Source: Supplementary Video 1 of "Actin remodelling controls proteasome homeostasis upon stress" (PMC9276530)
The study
The authors use budding yeast (Saccharomyces cerevisiae, BY4741 background) to ask how cells control translation of messenger RNAs for proteasome assembly chaperones, such as Adc17, when the growth-promoting kinase complex TORC1 is inhibited with rapamycin.

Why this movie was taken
It follows single ADC17 mRNA molecules together with Ede1, an early coat protein of clathrin-mediated endocytosis, in living cells. Green is Ede1 tagged with GFPEnvy. Magenta is PCP-mKate2, a phage coat protein fused to a red fluorescent protein, which binds PP7 stem loops inserted into the endogenous ADC17 mRNA. Single merged panel with several cells, imaged live on a Zeiss Airyscan microscope at 30 °C, cells attached to a concanavalin A-coated dish. The caption does not say whether rapamycin was present. 120 frames; the printed clock runs from 00:00 to 01:59, read here as min:s (units not printed), so about 1 s per frame. Scale bar 3 µm.

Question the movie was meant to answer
Where are the magenta and green signals in the cells, and how do their positions relate to each other over time?

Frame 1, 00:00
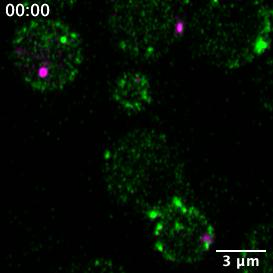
These budding yeast cells are running endocytosis at the plasma membrane while carrying a few ADC17 mRNAs in the cytoplasm. Ede1 arrives early at future endocytic sites and helps gather cargo and clathrin coat; in other studies it stays for tens of seconds to minutes, then leaves around the time actin pulls the membrane inward. ADC17 mRNA encodes a chaperone that helps assemble the proteasome's regulatory particle, and its translation must continue when TORC1 inhibition suppresses much other synthesis. The PP7 loops recruit PCP-mKate2, so each compact spot probably marks one or a few transcripts. The movie tests whether these diffuse freely or stay beside endocytic sites.

Ede1 is already clustered at the cortex, most densely in the lower cell, which looks like a large bud on a dimmer mother; two strong patches at their junction probably mark the neck, where Ede1 often concentrates. In this bud, an ADC17 spot lies against the cortex between two Ede1 patches, partly overlapping one. Another lies at the edge of an upper cell without an obvious Ede1 partner, and a third appears inside the upper-left cell's outline, away from its brightest patches. One instant cannot separate tethering from chance proximity; shared movement or prolonged contact would be stronger evidence.

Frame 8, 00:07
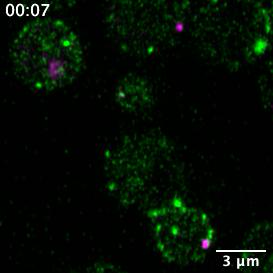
ADC17 mRNAs are showing two kinds of mobility, and the slow kind points to tethering. In the lower bud, the mRNA drops from view at 00:01, so its identity across that gap is uncertain. From 00:02 to 00:07, though, a compact spot stays at the same stretch of cortex, repeatedly overlapping or touching Ede1. A freely diffusing mRNA typically spreads over a micrometre or more in that time, so this one is probably held near an endocytic site.

The mRNA at the upper cell's edge also barely moves, yet no clear Ede1 patch accompanies it. Confinement may therefore not need Ede1 itself, or its partner may be dim or out of focus. In the upper-left cell, the compact spot briefly overlaps a little Ede1 at 00:02, then gives way by 00:04 to a diffuse patch, probably a transcript moving quickly or leaving focus rather than being degraded.

Most bright Ede1 patches persist, as expected for early coats over seven seconds.

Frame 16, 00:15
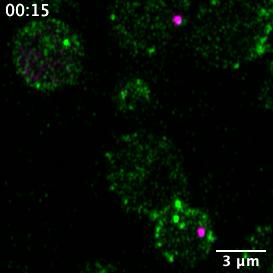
The ADC17 mRNA in the lower bud seems to be held at the cortex only reversibly. It keeps overlapping or touching Ede1 through 00:12, often as a smeared spot, which suggests it jiggles within a short range or partly leaves focus. By 00:14 it is compact again and lies inward, about half a micrometre from the nearest cortical Ede1, where it remains at 00:15. Contact therefore lasted roughly ten seconds, and the nearby Ede1 patches outlast it, so the mRNA probably detached from a persisting site rather than being released by coat disassembly.

In the small middle cell, an mRNA becomes distinct at the edge around 00:08, sits beside Ede1 at 00:11, and is lost by 00:14. The upper-left cell regains a compact spot at 00:08–00:10, then shows only diffuse signal, supporting fast motion or focus changes over degradation. The upper cell's mRNA dims at 00:10 but stays confined, still without an obvious Ede1 partner.

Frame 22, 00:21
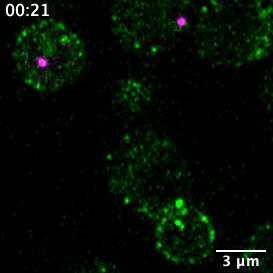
The ADC17 mRNA in the lower bud appears to stay loosely confined near one stretch of cortex, so the detachment I inferred at 00:14 now looks more like a short excursion. It blurs at 00:17–00:18, meets cortical Ede1 again at 00:19, and is compact just inside the cortex at 00:20. It has gone from view at 00:21, while Ede1 there persists. Repeated returns suggest a flexible or intermittent link, although loss of focus and the possibility of a different transcript limit that reading.

In the upper-left cell, a compact mRNA appears near the edge at 00:17 and lingers until 00:19, within about 0.2 µm of modest Ede1 patches in each frame though far from the cell's brightest one, then moves about 1 µm inward by 00:21. That pause fits a transient encounter with an endocytic site, or slow diffusion past one. The cell's brightest Ede1 patch dims only at 00:21, too recently to call coat disassembly.

The upper cell's mRNA remains within roughly a quarter of a micrometre. Ede1 overlaps it only fleetingly, at 00:16 and more weakly at 00:20–00:21, so its confinement outlasts any visible contact and something else may hold it.

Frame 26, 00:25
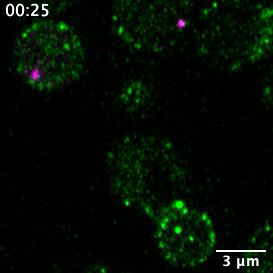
ADC17 mRNA in the upper-left cell is now alternating between pauses and quick steps, so any contact it makes is too brief to look like stable tethering. It holds still at 00:21–00:22, moves about 0.7 µm outward and slows at 00:23–00:24, then travels roughly another micrometre to the lower cortical region by 00:25, close to weak Ede1. That fits diffusion with short stops. Because Ede1 also appears across this cell's face, distance from its outline may not equal distance from membrane.

The upper cell's mRNA fades at 00:24 and returns at nearly the same place, probably after moving slightly out of focus, so its confinement without bright Ede1 persists.

In the lower bud, no compact mRNA returns. Two Ede1 patches away from the outline separate from about 0.4 to 1 µm and shift together. Static coats should not do this, so they may be mobile Ede1 assemblies, though patch turnover could mimic movement. The neck patch stays bright.

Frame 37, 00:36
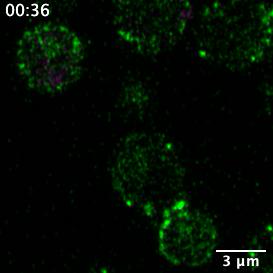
In the upper-left cell, the ADC17 mRNA pauses longer than I allowed for: it stays within about 0.3 µm of one position beside the lower cortex from 00:25 to 00:30, touching weak Ede1 on and off and most closely at 00:29. My claim that its contacts were too brief to suggest tethering was therefore premature. It steps about 0.6 µm along the cortex at 00:31, and by 00:32 has given way to faint signal that shifts across the lower cytoplasm through 00:36, consistent with release into faster movement or a change in focus.

The upper cell's mRNA is less fixed than it seemed, drifting roughly 0.6 µm along the edge while dimming. Ede1 now lies beside it at 00:30 and near it at 00:36, so this transcript may have an intermittent Ede1 partner or simply pass patches.

In the lower bud, an mRNA is visible just inside the neck side at 00:32–00:33 but not at 00:34. The two mobile Ede1 patches dim and recover, then vanish together between 00:31 and 00:32, which fits leaving the focal plane better than two separate disassemblies. Focus is in fact shifting: the small middle cell's Ede1 outline has shrunk by roughly 40% since the start, while Ede1 brightness in the upper-left cell has changed little.

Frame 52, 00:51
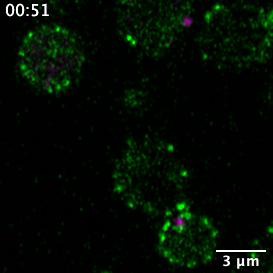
The lower bud now gives the longest case so far of an ADC17 mRNA confined near endocytic machinery. A bright, compact spot appears by 00:38 just inside the neck and stays visible there through 00:51. It is not fixed: it jitters 0.2–0.6 µm each second yet keeps within about half a micrometre of its mean position. It lies mostly 0.4–0.6 µm from the nearest Ede1 patch, comes closest to an inner patch at 00:45–00:46 and overlaps it at 00:50. Free diffusion with steps this large should have carried it well over a micrometre in 13 seconds, so a loose tether is likely, though crowding near the neck could also confine it. The inner patch flickers without the mRNA leaving, which leaves open whether that patch is the anchor.

The upper cell's mRNA stays at the same edge, drifting about half a micrometre, with Ede1 against it at 00:43 but no steady partner. The upper-left cell shows a compact mRNA only at 00:43–00:45, stepping about 0.8 and then 0.4 µm, consistent with fast movement.

In the mother, some Ede1 patches fade as others brighten, probably site turnover, although focus may contribute.

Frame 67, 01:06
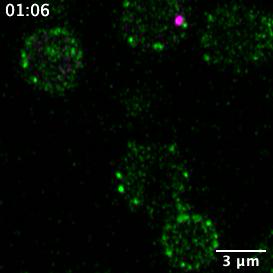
The lower bud's ADC17 mRNA has probably left the neck region: a compact spot lies about 1.3 µm deeper in the bud by 00:54, shifts about half a micrometre by 00:58, and is gone from view by 01:01. There it is slow but well away from the bright cortical Ede1, so my earlier equation of slow motion with tethering to endocytic sites was too simple. Polysome load, crowding or another structure could also slow it, and this may be a different transcript.

The upper cell gives the opposite case. Its mRNA holds the same edge, then Ede1 becomes visible against it at 01:01 and stays beside it through 01:06 as the mRNA moves about half a micrometre inward. The mRNA was there before the visible patch, which could mean a shared cortical domain, or Ede1 entering focus.

Ede1 sites turn over meanwhile: the neck cluster fades into a band on the bud side, while two mother patches and one in the upper cell strengthen.

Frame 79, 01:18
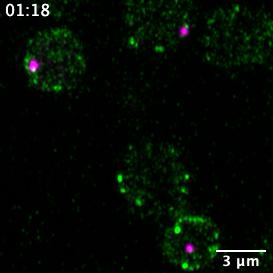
ADC17 mRNAs are again sorting into different behaviours, and contact with endocytic sites remains only part of the picture. In the lower bud, a transcript becomes visible at 01:14 and shuttles back and forth by about 0.4 µm until 01:16, keeping 0.6–0.7 µm from a bright cortical Ede1 patch at the bud's far side and overlapping a weak one at 01:16. It then moves about half a micrometre inward by 01:18, ending roughly 1 µm from that bright patch. Its slow phase therefore came near the cortex, close enough to an endocytic site that a loose link there is possible; polysome load or crowding could slow it equally well.

The upper cell's mRNA wanders back and forth within about 0.7 µm of its edge, and Ede1 now stays near it: a patch lies within about half a micrometre in every frame and within 0.3 µm in most. The two keep changing their spacing, so a loose link to a cortical neighbourhood fits better than rigid attachment to one coat. The upper-left cell's transcript returns clearly only at 01:18, against cortical Ede1, too briefly to judge tethering.

A bright Ede1 assembly appears by 01:12 just inside the bud neck and shifts about 0.3 µm inward. Its abrupt appearance suggests arrival from another focal plane rather than gradual coat growth. The mother's paired patches persist.

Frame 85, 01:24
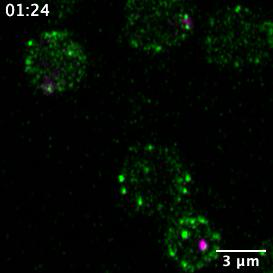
The upper-left cell's ADC17 mRNA is travelling rather than staying held. It moves 0.5–0.7 µm per second along the lower cortex until 01:20, steps about 1 µm inward, pauses at 01:21–01:22, then returns to the cortex, where only a faint, spread signal overlaps weak Ede1 at 01:24. Its contact with the cortical Ede1 region thus looks like a passing encounter, although sliding along the membrane or cortical ER could produce the first leg. An Ede1 patch bright only from 01:20 to 01:23 is too brief for a normal early coat and probably crossed the focal plane.

The upper cell's mRNA instead stays within about 0.6 µm, with one or two Ede1 patches beside it in most frames since 01:19, strengthening the case for a loose cortical link.

In the bud, the mRNA blurs from 01:19 and approaches the side cortex by 01:23, so its slow phase was temporary. The inner Ede1 assembly drifts about 0.5 µm without it, over 1 µm away.

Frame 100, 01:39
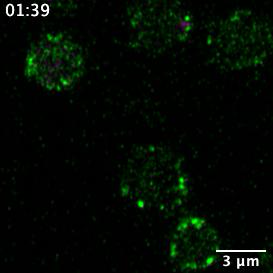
The upper cell's ADC17 mRNA gives the best evidence so far for a lasting link to one cortical neighbourhood. It lies between two Ede1 patches at 01:24, is not visible at 01:26–01:33, then reappears faintly at 01:34 and by 01:39 sits between patches again, within about 0.3 µm of its earlier position. Focus changes probably hid it, though another transcript could have arrived at the same domain.

In the upper-left cell, a bright compact mRNA lies against Ede1 at 01:26, only about 0.3 µm from its 01:24 position, so calling that cortical contact a passing encounter was premature. It steps about 0.6 µm along the cortex at 01:27, is lost at 01:28–01:29, then returns blurred at 01:30 and compact at 01:31 within about 0.2 µm of where it vanished, between two bright Ede1 patches and beside a weaker one. It is faint afterwards. This return fits one transcript dipping out of focus in a confined cortical region better than lasting release.

The bud's mRNA blurs toward the side cortex and is lost by about 01:31. Ede1 strengthens roughly 0.6 µm away from 01:28 while the mRNA is still fading, but without visible contact. The inner Ede1 assembly vanishes by 01:28.

The mother's paired patches fade from about 01:30 while the neighbouring patch stays bright. Coat turnover is possible, but the cells' outlines are also shrinking as focus drifts, which could remove patches from one side first.

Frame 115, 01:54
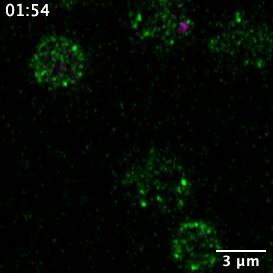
The upper cell's ADC17 mRNA is being held in one small cortical neighbourhood, apparently without depending on close contact with any single Ede1 coat. It is visible in every frame, keeping within about 0.4 µm of its mean position over 15 seconds, less than free diffusion should allow. A bright Ede1 patch lies about 0.3 µm from it at 01:39–01:40, then about 0.5 µm away through 01:48; the patch then dims and the gap widens to 0.7–0.9 µm by 01:51–01:53. At 01:52 the mRNA is compact with no strong partner, and at 01:54 only weak Ede1 lies near it. The tether could be a longer-lived cortical structure where coats come and go, or Ede1 too dim to see.

The lower bud shows no compact mRNA, and the upper-left cell shows only diffuse central signal. I earlier read such signal as fast transcripts, but unbound PCP-mKate2 could produce it too.

In the mother, one of two adjacent Ede1 patches fades by 01:52 while its neighbour persists, and the bud's neck cluster thins to a weaker band by 01:54. Site turnover could explain both, but the outlines of mother, bud and upper-left cell are all shrinking as the focal plane moves away from their widest parts, so these losses cannot be read as coat disassembly.

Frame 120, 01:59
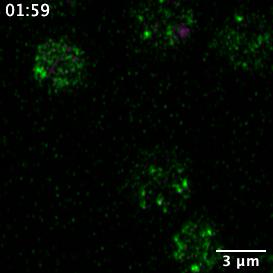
The upper cell's ADC17 mRNA remains held in its small cortical neighbourhood to the end, even as its Ede1 surroundings change. It stays within about 0.3 µm, becomes more diffuse from 01:57, and by 01:59 has Ede1 patches nearby but no bright one on it. This again favours a lasting local tether over a fixed bond to one coat, though dim Ede1 could be missed.

The upper-left cell gains a strong Ede1 cluster at its edge at 01:58. Only diffuse PCP-mKate2 signal lies inside it, so Ede1 clustering is not enough to hold a visible transcript there. The cluster's one-second appearance, as the Ede1 rim of this cell and the bud gives way to a filled face, suggests a shift in focus more than assembly.

In the mother, an Ede1 patch returns at 01:55 about half a micrometre from the persistent one, weakening my turnover reading of the fading at 01:52.

Overall, the movie supports intermittent, sometimes prolonged, association with endocytic regions rather than constant pairing.

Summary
Yeast cells gather Ede1 at cortical endocytic sites while one or a few ADC17 mRNAs move or pause among them. In the lower cell, probably a large bud, an mRNA repeatedly touched cortical Ede1 from 00:00 to 00:19, with an inward excursion at 00:14–00:15. A compact spot, perhaps another transcript, jittered within about 0.5 µm of one position near the neck from 00:38 to 00:51, then moved over a micrometre deeper by 00:54; one reappeared at 01:14–01:30.

The upper-left cell's mRNA paused beside weak Ede1 at 00:17–00:19 and 00:25–00:30, moved quickly at 01:18–01:21, and returned to one cortical spot at 01:31 after vanishing at 01:28. The upper cell's mRNA stayed near one edge, with a gap at 01:26–01:33, while Ede1 around it came and went; it remained within about 0.4 µm of its mean position from 01:39 to 01:59. This suggests reversible holding in cortical neighbourhoods, not a fixed bond to one coat. Focus drifted throughout: the small middle cell faded from view by about 01:20 and the other outlines shrank, preventing firm coat or mRNA lifetimes.

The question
This movie answers partly. Ede1 lies mainly in cortical patches, densest around the bud neck and bud cortex. ADC17 mRNAs occur both near the cortex and inside cells. They sometimes touch or partly overlap Ede1 (bud, 00:02–00:12; upper-left cell, 00:29 and 01:24–01:26; upper cell, 01:01–01:15), and also lie apart from it (upper cell, 00:00–00:15; bud, 01:18–01:22). Most Ede1 patches carry no visible mRNA. In the upper-left cell, the mRNA is within 0.3 µm of an Ede1 patch in 42% of the frames where it is clear, against about 14% when its track is compared with Ede1 from other times. The same comparison does not exceed chance in the upper cell (20% against 20%) and is inconclusive in the Ede1-rich bud (31% against 21%). The association is therefore intermittent and sometimes prolonged, with clear excess over chance in one cell. Later work from this laboratory reports that Ede1 is needed to bring ADC17 mRNA to cortical actin patches after stress [PMC10792233]. With few transcripts, focal drift and no stated treatment, this movie cannot show that Ede1 tethers the mRNA, that rapamycin matters, or that translation occurs there.

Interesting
Bright Ede1 assemblies lie inside the bud's cortical ring and shift (00:00–00:31, 00:38–00:54, 01:12–01:27). They may be mobile condensates, which form in cells with excess Ede1 or lacking endocytic adaptors but were not seen in wild-type cells [PMC9064294], or membrane patches from another plane. The companion recording of Ede1 and ADC17 also shows bright Ede1 bodies inside two cells' outlines, one for most of two minutes. My confidence is low to moderate. Fast z-stacks, Sla1 or Atg8 co-imaging and FRAP would help.

The upper cell's mRNA outlasts its changing Ede1 contacts. A longer-lived cortical structure, perhaps actin-associated or cortical ER, could hold it. I am moderately confident in the confinement but not its cause. Tracking mRNA with Abp1 and an ER marker, with latrunculin or in ede1Δ cells, would separate these.

Compact mRNAs recur in the bud, while none is evident in its mother. This could reflect bud-directed transport, or chance and focus; confidence is low. Counting ADC17 by smFISH in wild-type and she2Δ mother–bud pairs would test it. The bud mRNA's slow phase away from bright Ede1 at 00:54–00:58 could reflect polysome load, testable by tracking start-codon mutants.

